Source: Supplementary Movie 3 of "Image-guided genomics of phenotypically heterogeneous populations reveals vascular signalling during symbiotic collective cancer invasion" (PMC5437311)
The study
The authors embed spheroids of human H1299 non-small cell lung cancer cells in a 3D matrix. They call the first cell of an invading chain a "leader" and the cells trailing it "followers". They mark chosen living cells by photoconversion with a 405 nm laser, sort them and expand them into separate leader and follower lines, then compare the lines.

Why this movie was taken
It is part of the basic description of the purified lines. It shows one spheroid made only of leader cells, untreated, in Matrigel. Green is Dendra2 with a palmitoylation tag that targets it to the plasma membrane, so it outlines the cells. Live confocal, 10x objective, single panel. Imaging began about 8 h after embedding by the caption (the methods say about 6 h). One image every 10 min; the printed clock runs from 7:32 PM to 6:02 AM, about 10.5 h. Scale bar 100 µm. Whether frames are single planes or projections is not stated.

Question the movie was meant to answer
How does a spheroid made only of purified leader cells behave in the matrix over time, in its extent, its outline and the arrangement of its cells?

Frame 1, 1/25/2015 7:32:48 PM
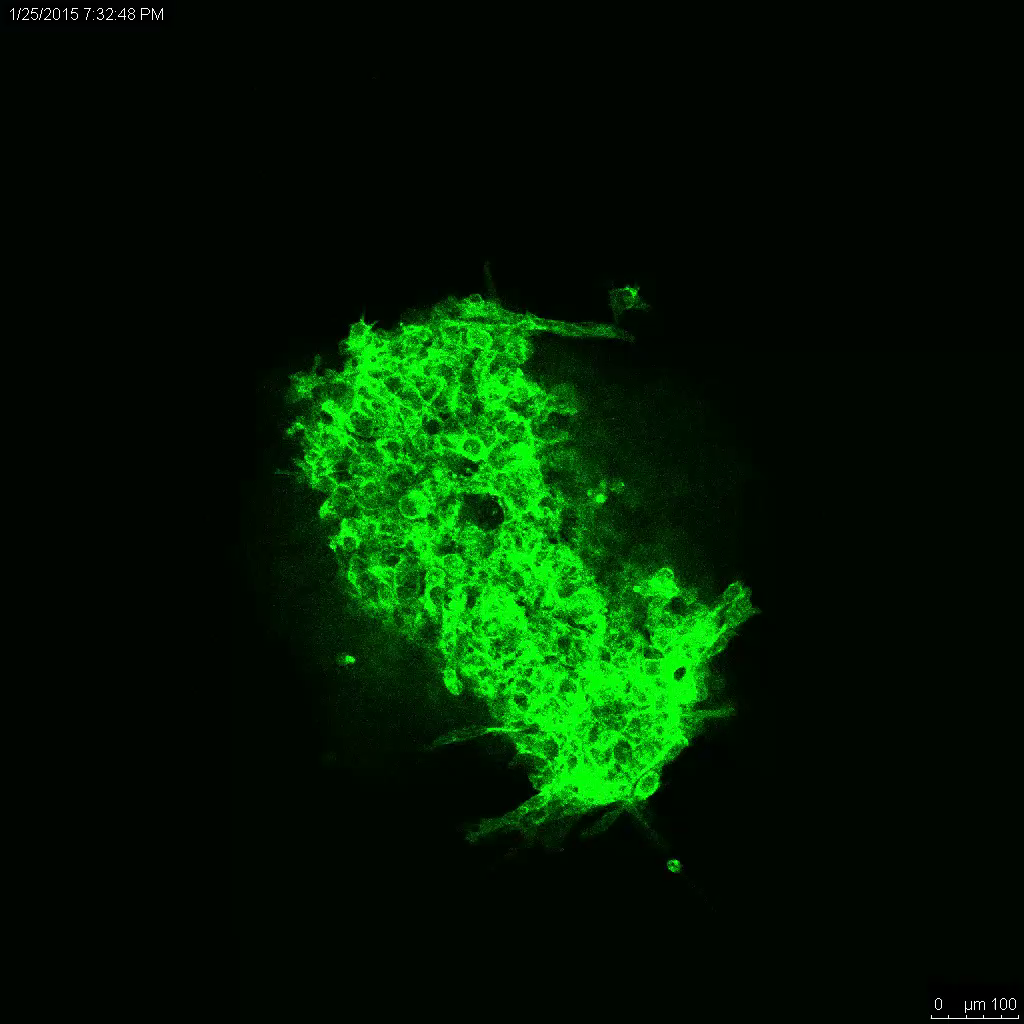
This spheroid consists of H1299 lung cancer cells descended from cells that once headed invasive chains, now without followers. To invade Matrigel, a laminin- and collagen IV-rich gel, a cell generally extends actin-driven protrusions, grips matrix through integrins, pulls, and squeezes through or degrades the mesh. Whether neighbours are drawn along depends on the adhesions between them. The movie therefore asks whether cells selected for leading can expand as a group, or whether they detach or stay in place when every neighbour is a leader.

About 8 h after embedding, invasion has already begun. The cells in sharp focus form one elongated mass, about 630 by 350 µm, but a dim haze on both long flanks completes a rounder outline of about 670 by 580 µm. The spheroid is therefore probably rounded, and the mass is the part crossed by the optical plane. Palmitoylated Dendra2 outlines rounded to polygonal cells packed in the interior, while edge cells have polarised outward into slender processes, some about 100 µm long, mainly at the two ends. Cohesion may be imperfect: gaps interrupt the interior and a few cells or fragments lie apart, though the ragged flanks could simply be where the tissue leaves focus. The isolated cell near the upper end bears short spikes, so it is probably alive and probing the matrix, but one frame cannot show whether it migrated there or was separated during embedding.

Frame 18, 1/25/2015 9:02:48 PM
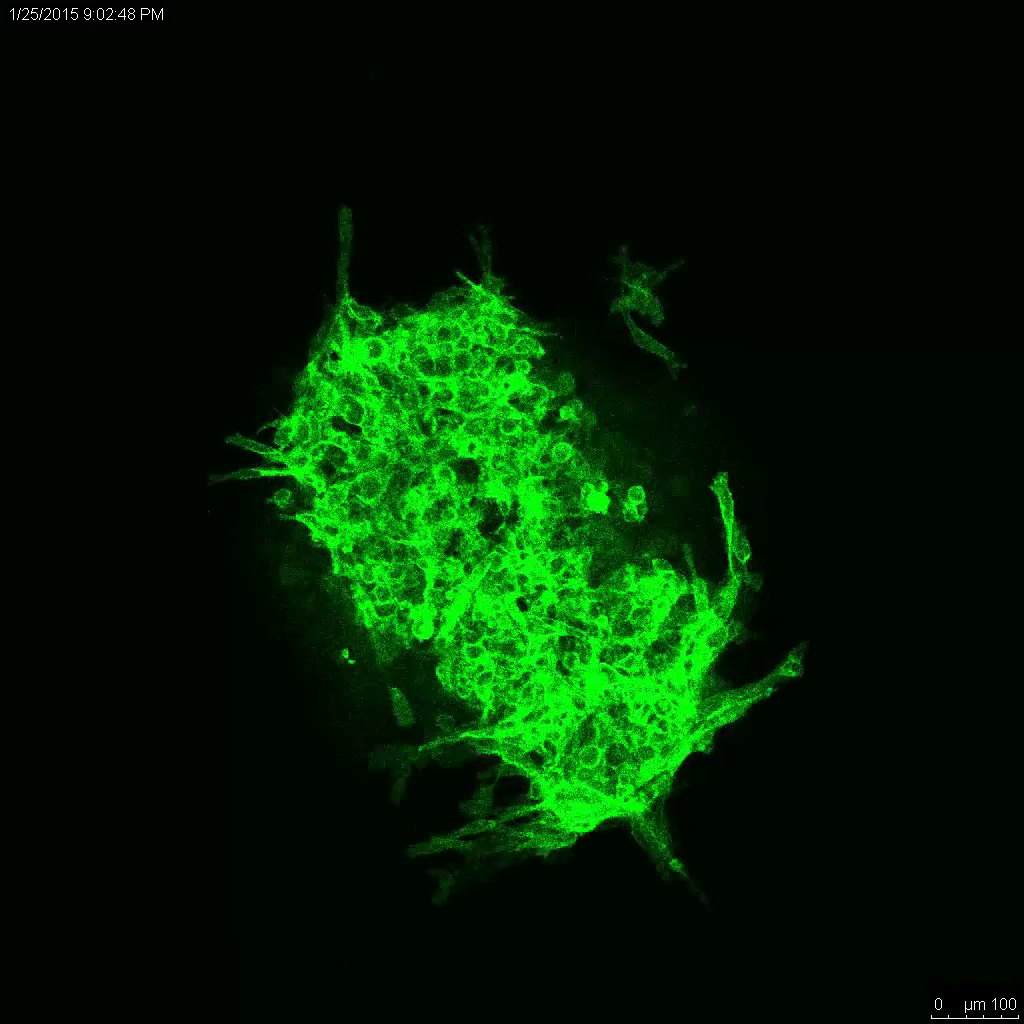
The leader cells are turning more of the spheroid edge into invasive front, and at least one has let go of the mass. New processes emerge from the upper and left flanks, while existing strands at the lower end lengthen. The fastest, at the upper left, gains about 115 µm in its last hour, close to 2 µm/min; the left-flank tips run nearer 0.6 µm/min. Such extension probably reflects actin-driven protrusion with integrin grip on the gel. The in-focus mass lengthens only about 7% and grows 18% in area, so reach comes mostly from individual outgrowths.

The long process near the upper end turns out to belong to a whole elongated cell. It forks, touches the isolated cell, thins its link to the mass and loses it by about 8:40 PM, yet keeps contact with its new neighbour. That suggests adhesion to the mass is weak, though the cell lies over the edge of the out-of-focus flank and may still touch spheroid cells below the plane. The isolated cell has spread long arms, confirming it is alive. A thin process on the lower left flank also now appears separated; it lies in the same kind of haze, so its connection may be out of focus.

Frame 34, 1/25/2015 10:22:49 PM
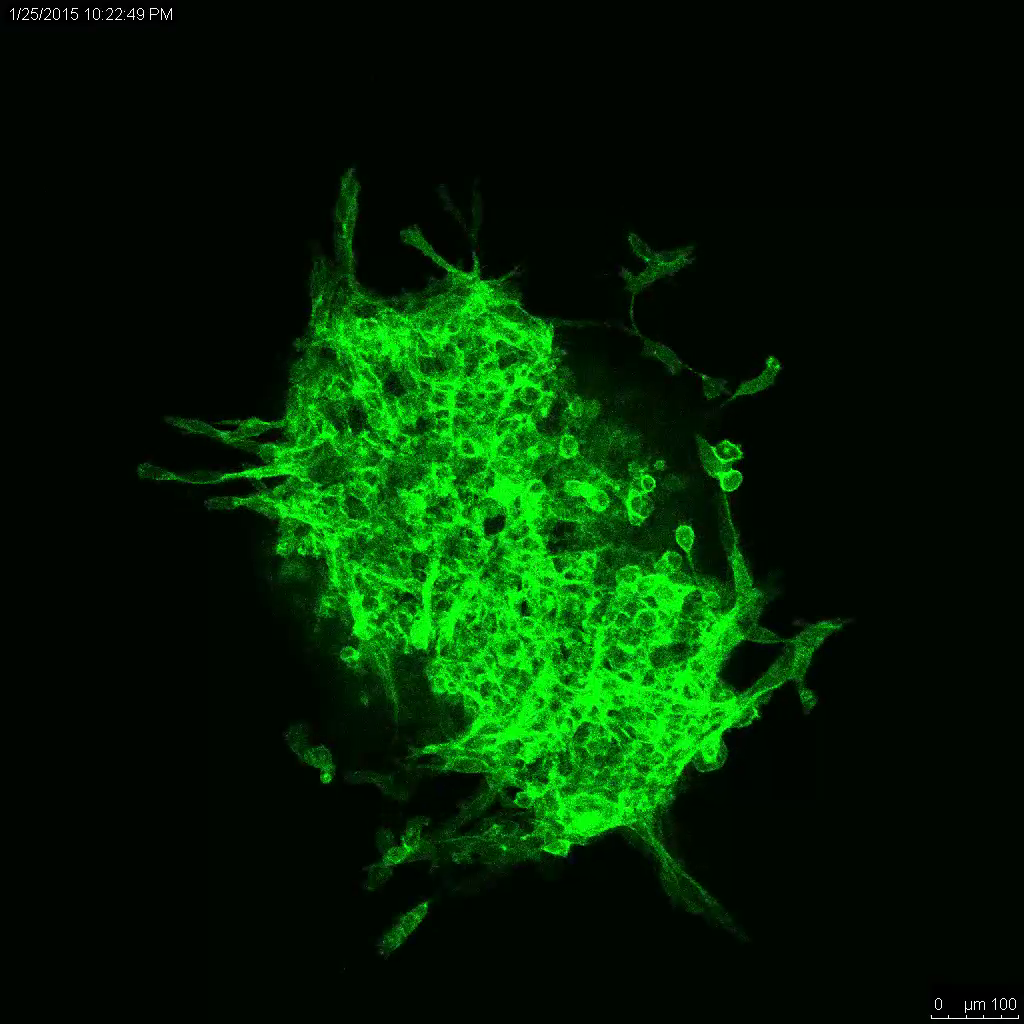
The leader cells are now moving out as whole cells, mostly one at a time or in loose strings, while the in-focus core grows only modestly, by about 13% in area. On the left flank the longest strand gains roughly 80 µm in 80 min, and cell bodies now bulge along strands there and at both ends, so nuclei are probably following their protrusions. At the lower end a spindle-shaped cell slides along a strand and comes off its end.

The earlier deserter crawls away from the isolated cell, drawing out a thin thread between them, and ends up in a broken line with another spindle that gradually comes into focus beside it. The deserter travels over the hazy flank, so it is partly moving along the spheroid's out-of-focus surface and not simply out into the gel. A fine process also reaches it from the mass. These fragile contacts suggest adhesion that is weak but not absent, though retraction fibres could look similar.

On the right flank, one spindle rounds up on a thin tail. At a strand tip nearby, one of two overlapping cells becomes a smooth sphere while the other keeps ruffling; rounding could mean entry into mitosis or loss of matrix grip, and no division is visible yet. A small cell also buds off the far-right strand on a thin tail.

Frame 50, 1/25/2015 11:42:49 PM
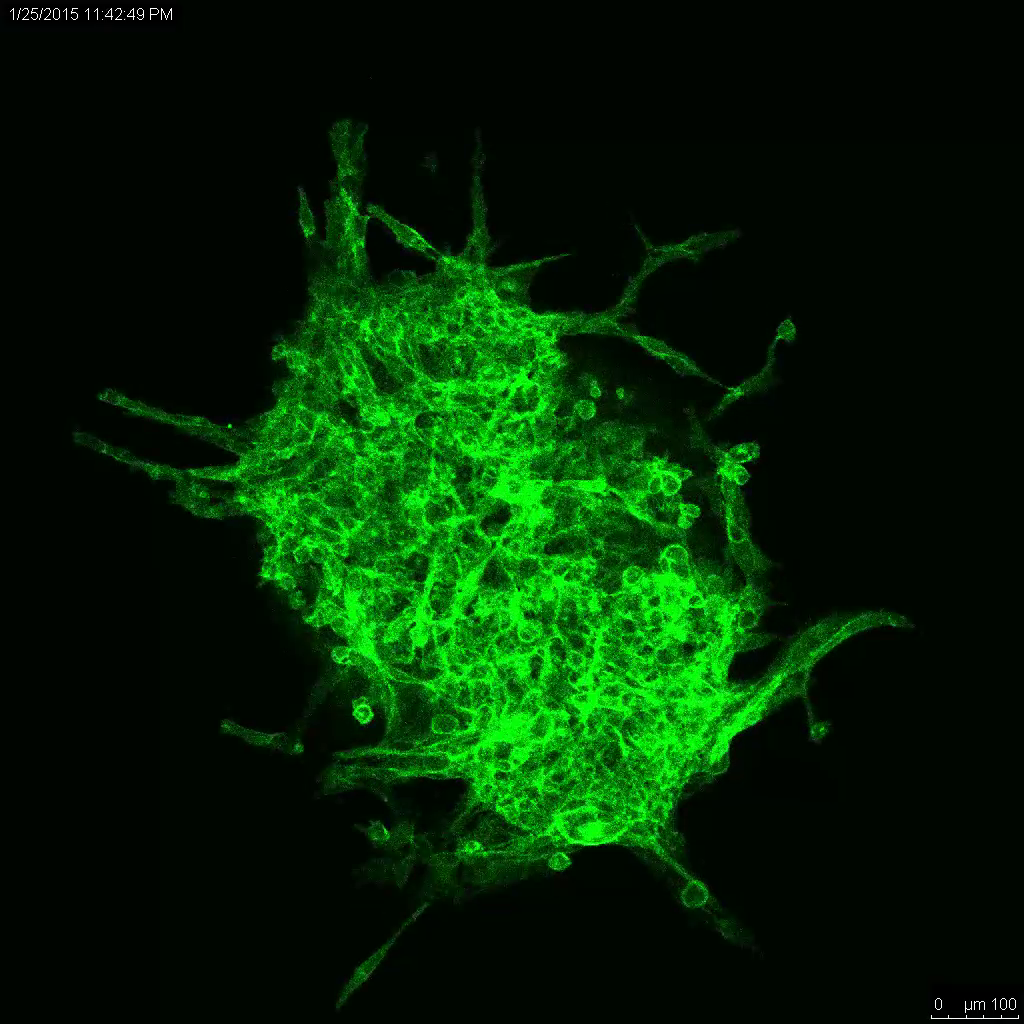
The leader cells now advance partly as groups, and the core spreads somewhat faster, gaining about 18% in area. Its left edge moves out about 40 µm, cells fill part of the lower-left notch, and parallel processes there lengthen by roughly 85 µm, probably sharing a route or track in the gel. The left-flank tips continue at about 1 µm/min, and the top outgrowth widens into a multicellular stalk.

The fine process reaching the deserter and its neighbours thickens into a cellular bridge to the mass, so contacts can persist or reform. It also argues against a mere retraction fibre, though a focus shift could contribute. By contrast, the spindle off the lower end moves farther out, trailing a long, thin tail.

Some of the rounding now looks mitotic. The tailed cell on the right flank loses its tail, stays spherical for about an hour, and at 11:32 PM is replaced by two or three small lobes in contact, probably daughters. The round cell at the nearby strand tip loses its shape at about 10:50 PM and gives way to two small bodies by 11:22 PM, a less certain division. Another cell rounds up within the lower-right strand from about 11:12 PM and is still spherical. Separately, the small cell hanging from the far-right strand drifts about 40 µm out on its tail.

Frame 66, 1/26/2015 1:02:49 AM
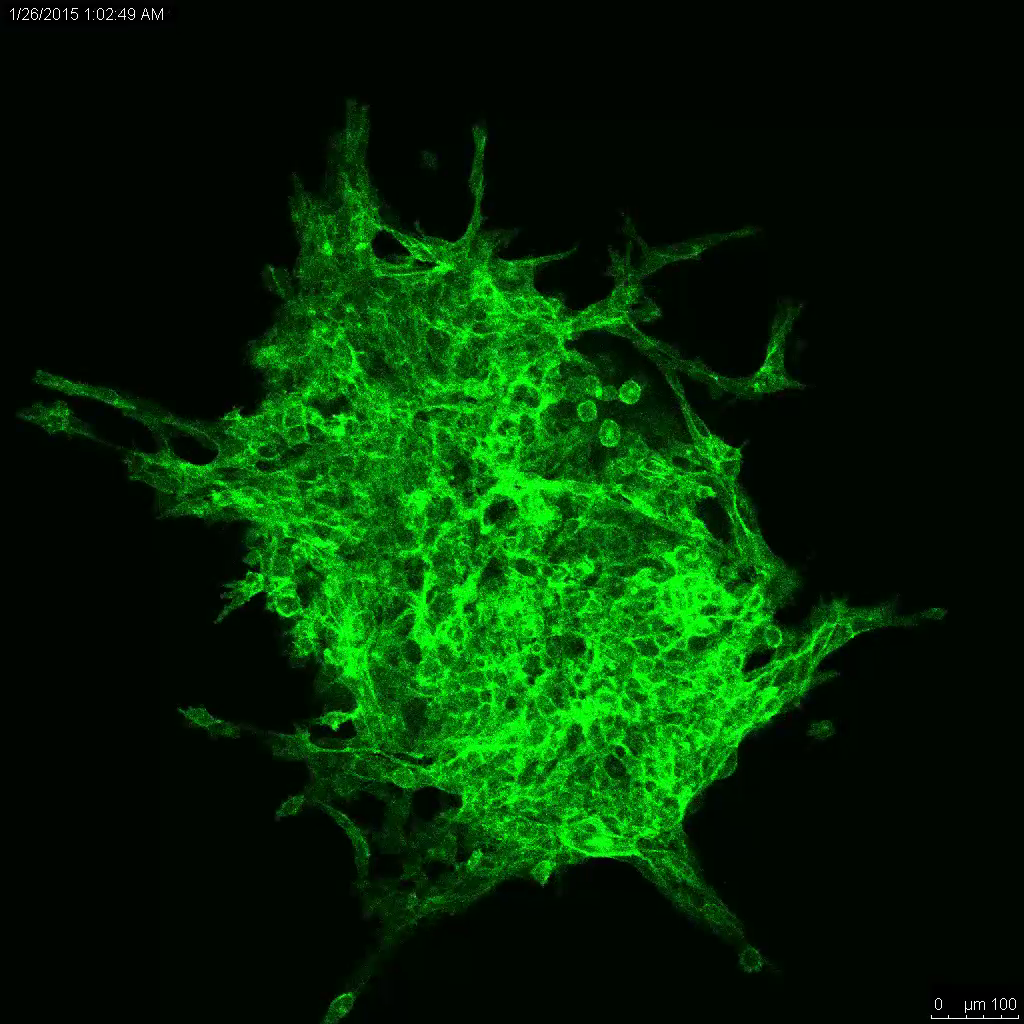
The leader cells are now advancing as branched, multicellular outgrowths, because cell bodies from the core are filling in behind the pioneers; the in-focus core grows about 28% in area, its fastest interval so far. The left-flank tips gain about 65 µm in 80 min, a little slower than before, but they now arise from a broad wedge of elongated cells. The top stalk likewise thickens and merges with its neighbouring spindle. Followers in position need not be a different cell type; tracks opened in the gel, retained adhesions, or both could recruit them.

Leader cells also divide inside an invading strand. The sphere in the lower-right strand becomes oval at 11:52 PM and by 12:02 AM is two small cells with a membrane between them, which then spread back into the strand. It had been rounding for about 50 min, as expected for mitosis. A different cell at the tip of that strand becomes compact and roundish from about 12:12 AM.

On the right flank, the strand below extends upward and meets the deserters' bridge at about 12:40 AM, closing an arc, and the cells at the strand tip spread into it. Separated cells at lower left also become linked to the mass. Movement is not uniformly outward: the spindle off the lower end draws back before reaching out again. The small cell below the far-right strand loses its thin tail and barely moves.

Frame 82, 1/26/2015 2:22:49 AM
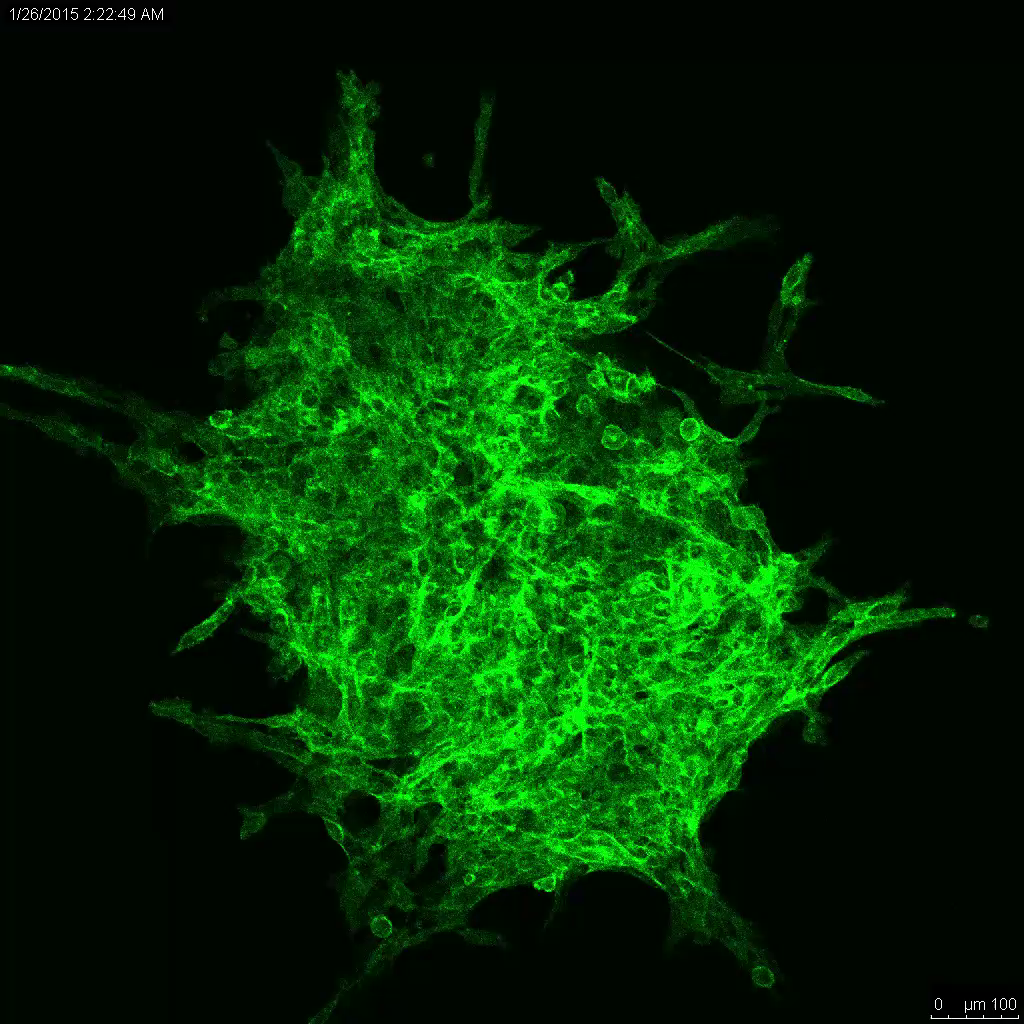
The leader cells keep invading along several multicellular routes, but the links within them prove temporary. On the right flank, a cell in the arc shortens and rounds at its lower end from about 1:42 AM, the strand above it thins to a thread, and the arc parts at about 2:02 AM. Rounding thus comes before the break and may have caused it; mitosis is likely but not yet shown. The deserters' upper link to the mass also thins to a tail by about 2:10 AM. Their outer arm lengthens by about 90 µm, but most of this, roughly 75 µm, comes while that link is still broad, so the frames do not show that detached cells extend as fast. Meanwhile a new process grows up from the mass and reaches the deserters by 2:22 AM, so replacement contact is almost immediate.

Elsewhere, the left-flank strands and the lower-end strand run out of view, so their reach can no longer be measured. Cells fill more of the lower-left notch, new processes break from the upper-left edge, and one cell at lower left is spherical from about 1:52 AM.

The cell at the lower-right tip puts out short processes until about 2:00 AM and only then becomes a smooth sphere. The small outlier below the far-right strand elongates toward it and leaves view at about 1:30 AM; a process from the strand then occupies its place.

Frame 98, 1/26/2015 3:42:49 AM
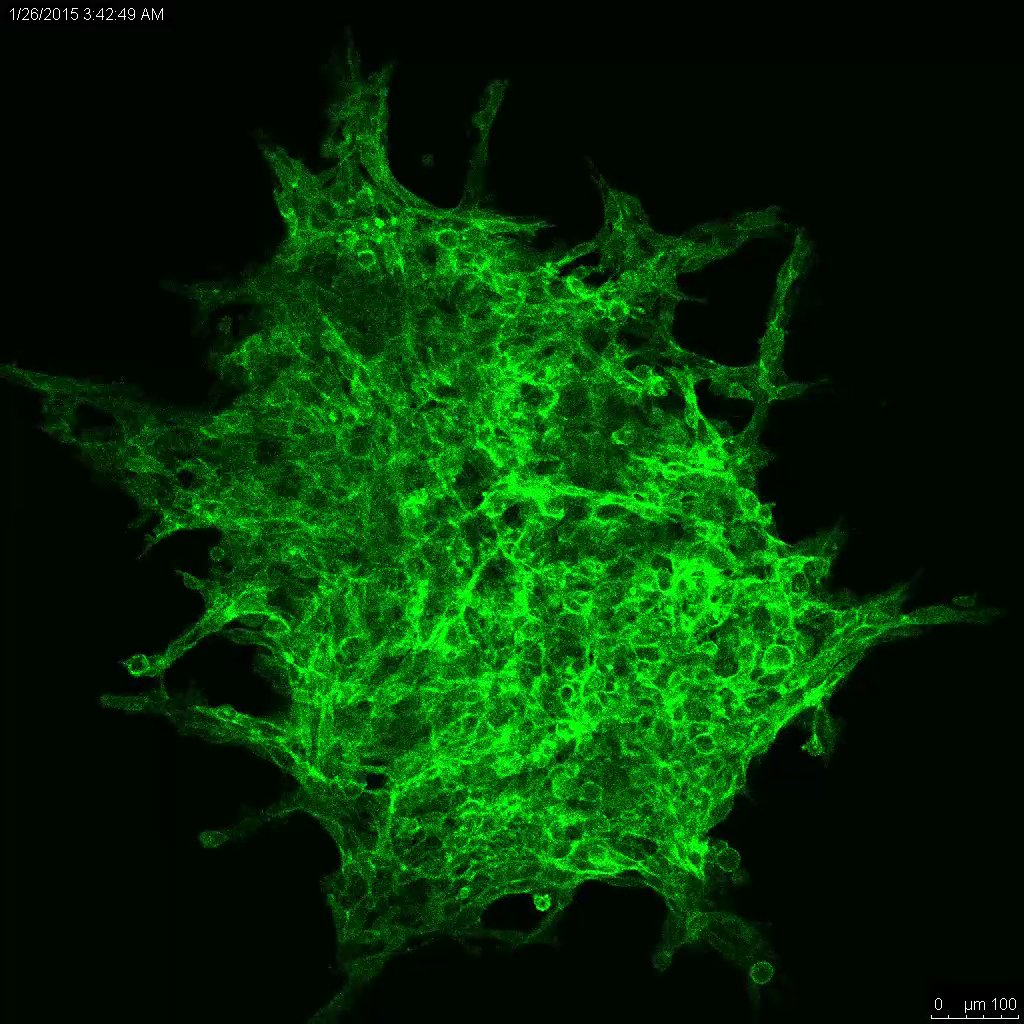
The leader cells divide at several places while they extend a connected, branching network. The round cell of the broken arc becomes two at about 2:32-2:42 AM, the lower-left sphere becomes two at 2:42 AM after about 50 min, and a large oval cell on the right edge becomes two small round cells at 3:32 AM. The daughters flatten back into the tissue within about 20-30 min. Much of the rounding is therefore mitotic, and new cells are being added inside the invading front. Rounding of the arc cell can also explain why that strand parted.

The deserters stay in contact with the mass through the new process from below, which thickens. The cell on their thin tail is drawn back to the mass, leaving a fine thread, and by about 3:12 AM a broader bridge is present again. The outer arm is withdrawn by nearly 80 µm within about 30 min, so protrusions are exploratory; traction from the renewed contacts or repolarisation could do this.

At lower left, three outgrowths lengthen by roughly 45-60 µm, slower than the earlier fastest tips. One spindle's leading end rounds into a bulb while its stalk stays attached. Cells fill the small gap in the notch behind, and the upper left wedge broadens. The cell at the lower-right tip has now been a smooth sphere for about 90 min, longer than the cells that divided here, so a delayed mitosis or poor matrix grip is possible.

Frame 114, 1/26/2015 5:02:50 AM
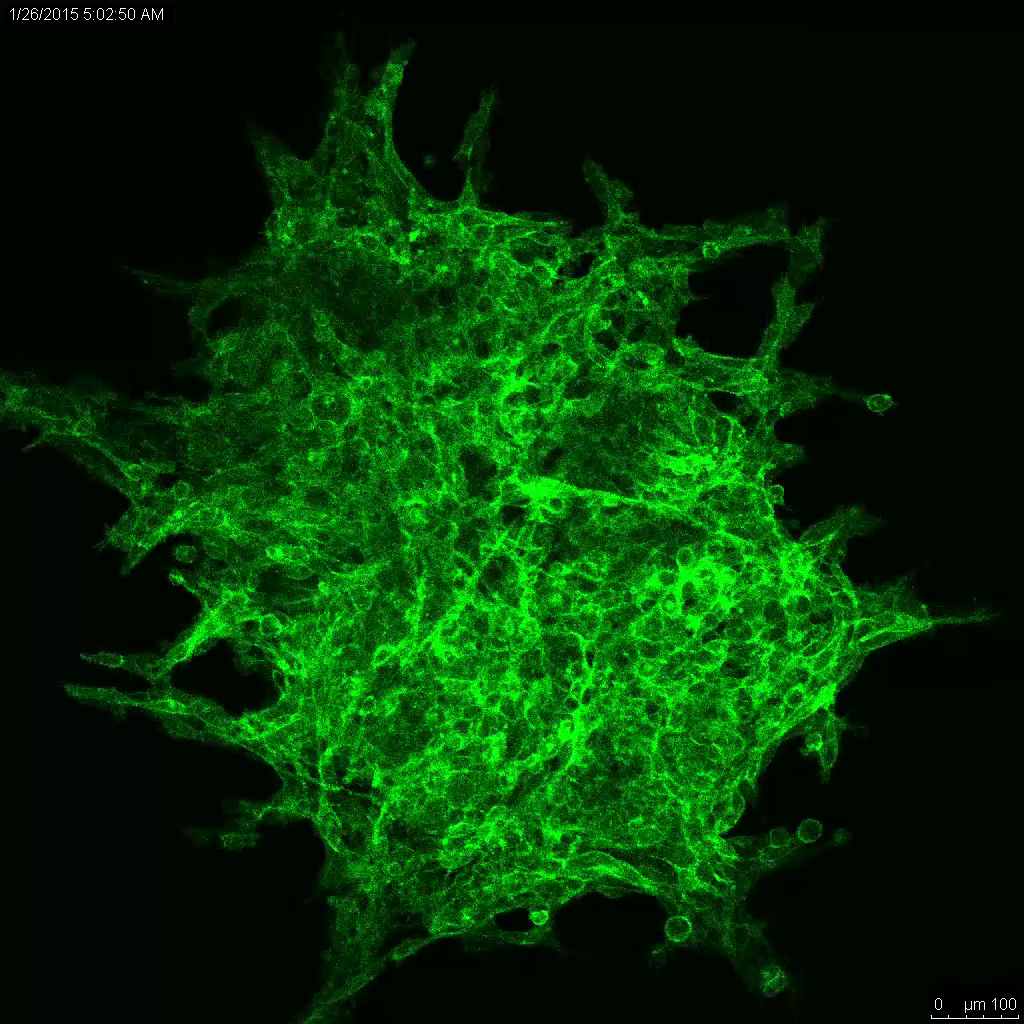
The leader cells are now consolidating earlier routes into broader tissue while sending out new pioneers. On the right flank, the rejoined deserters stay linked for the whole interval. Cells fill most of the gap behind their bridge early on, so renewed contacts can become a multicellular base. From that junction a new process extends about 70 µm, and its tip then rounds into a bulb on a thin stalk.

The long-rounded cell at the lower-right tip breaks up at 3:52 AM, within the first 10 min, into about three lobes separated by bright membrane, and stays a lobed cluster in place. This looks like a delayed, perhaps multipolar, division, though blebbing or dying is possible. Leader cells in this system are reported to proliferate slowly because of mitotic deficiencies (PMC5991406), which would fit.

At lower left, the earlier bulb re-elongates into a spindle about 45 µm farther out with no division seen, so rounding can also be a reversible pause, probably through changed matrix grip. Other outgrowths at upper left and lower left gain roughly 40-50 µm. The far-right strand reaches the edge of view by about 4:12 AM with a swollen cell body passing along it, then draws back by roughly 35 µm.

Around the lower right, several round cells now lie at the edge. One travels outward by about 100 µm while remaining round, at about 2 µm/min in the last half hour, apparently along a strand growing ahead of it.

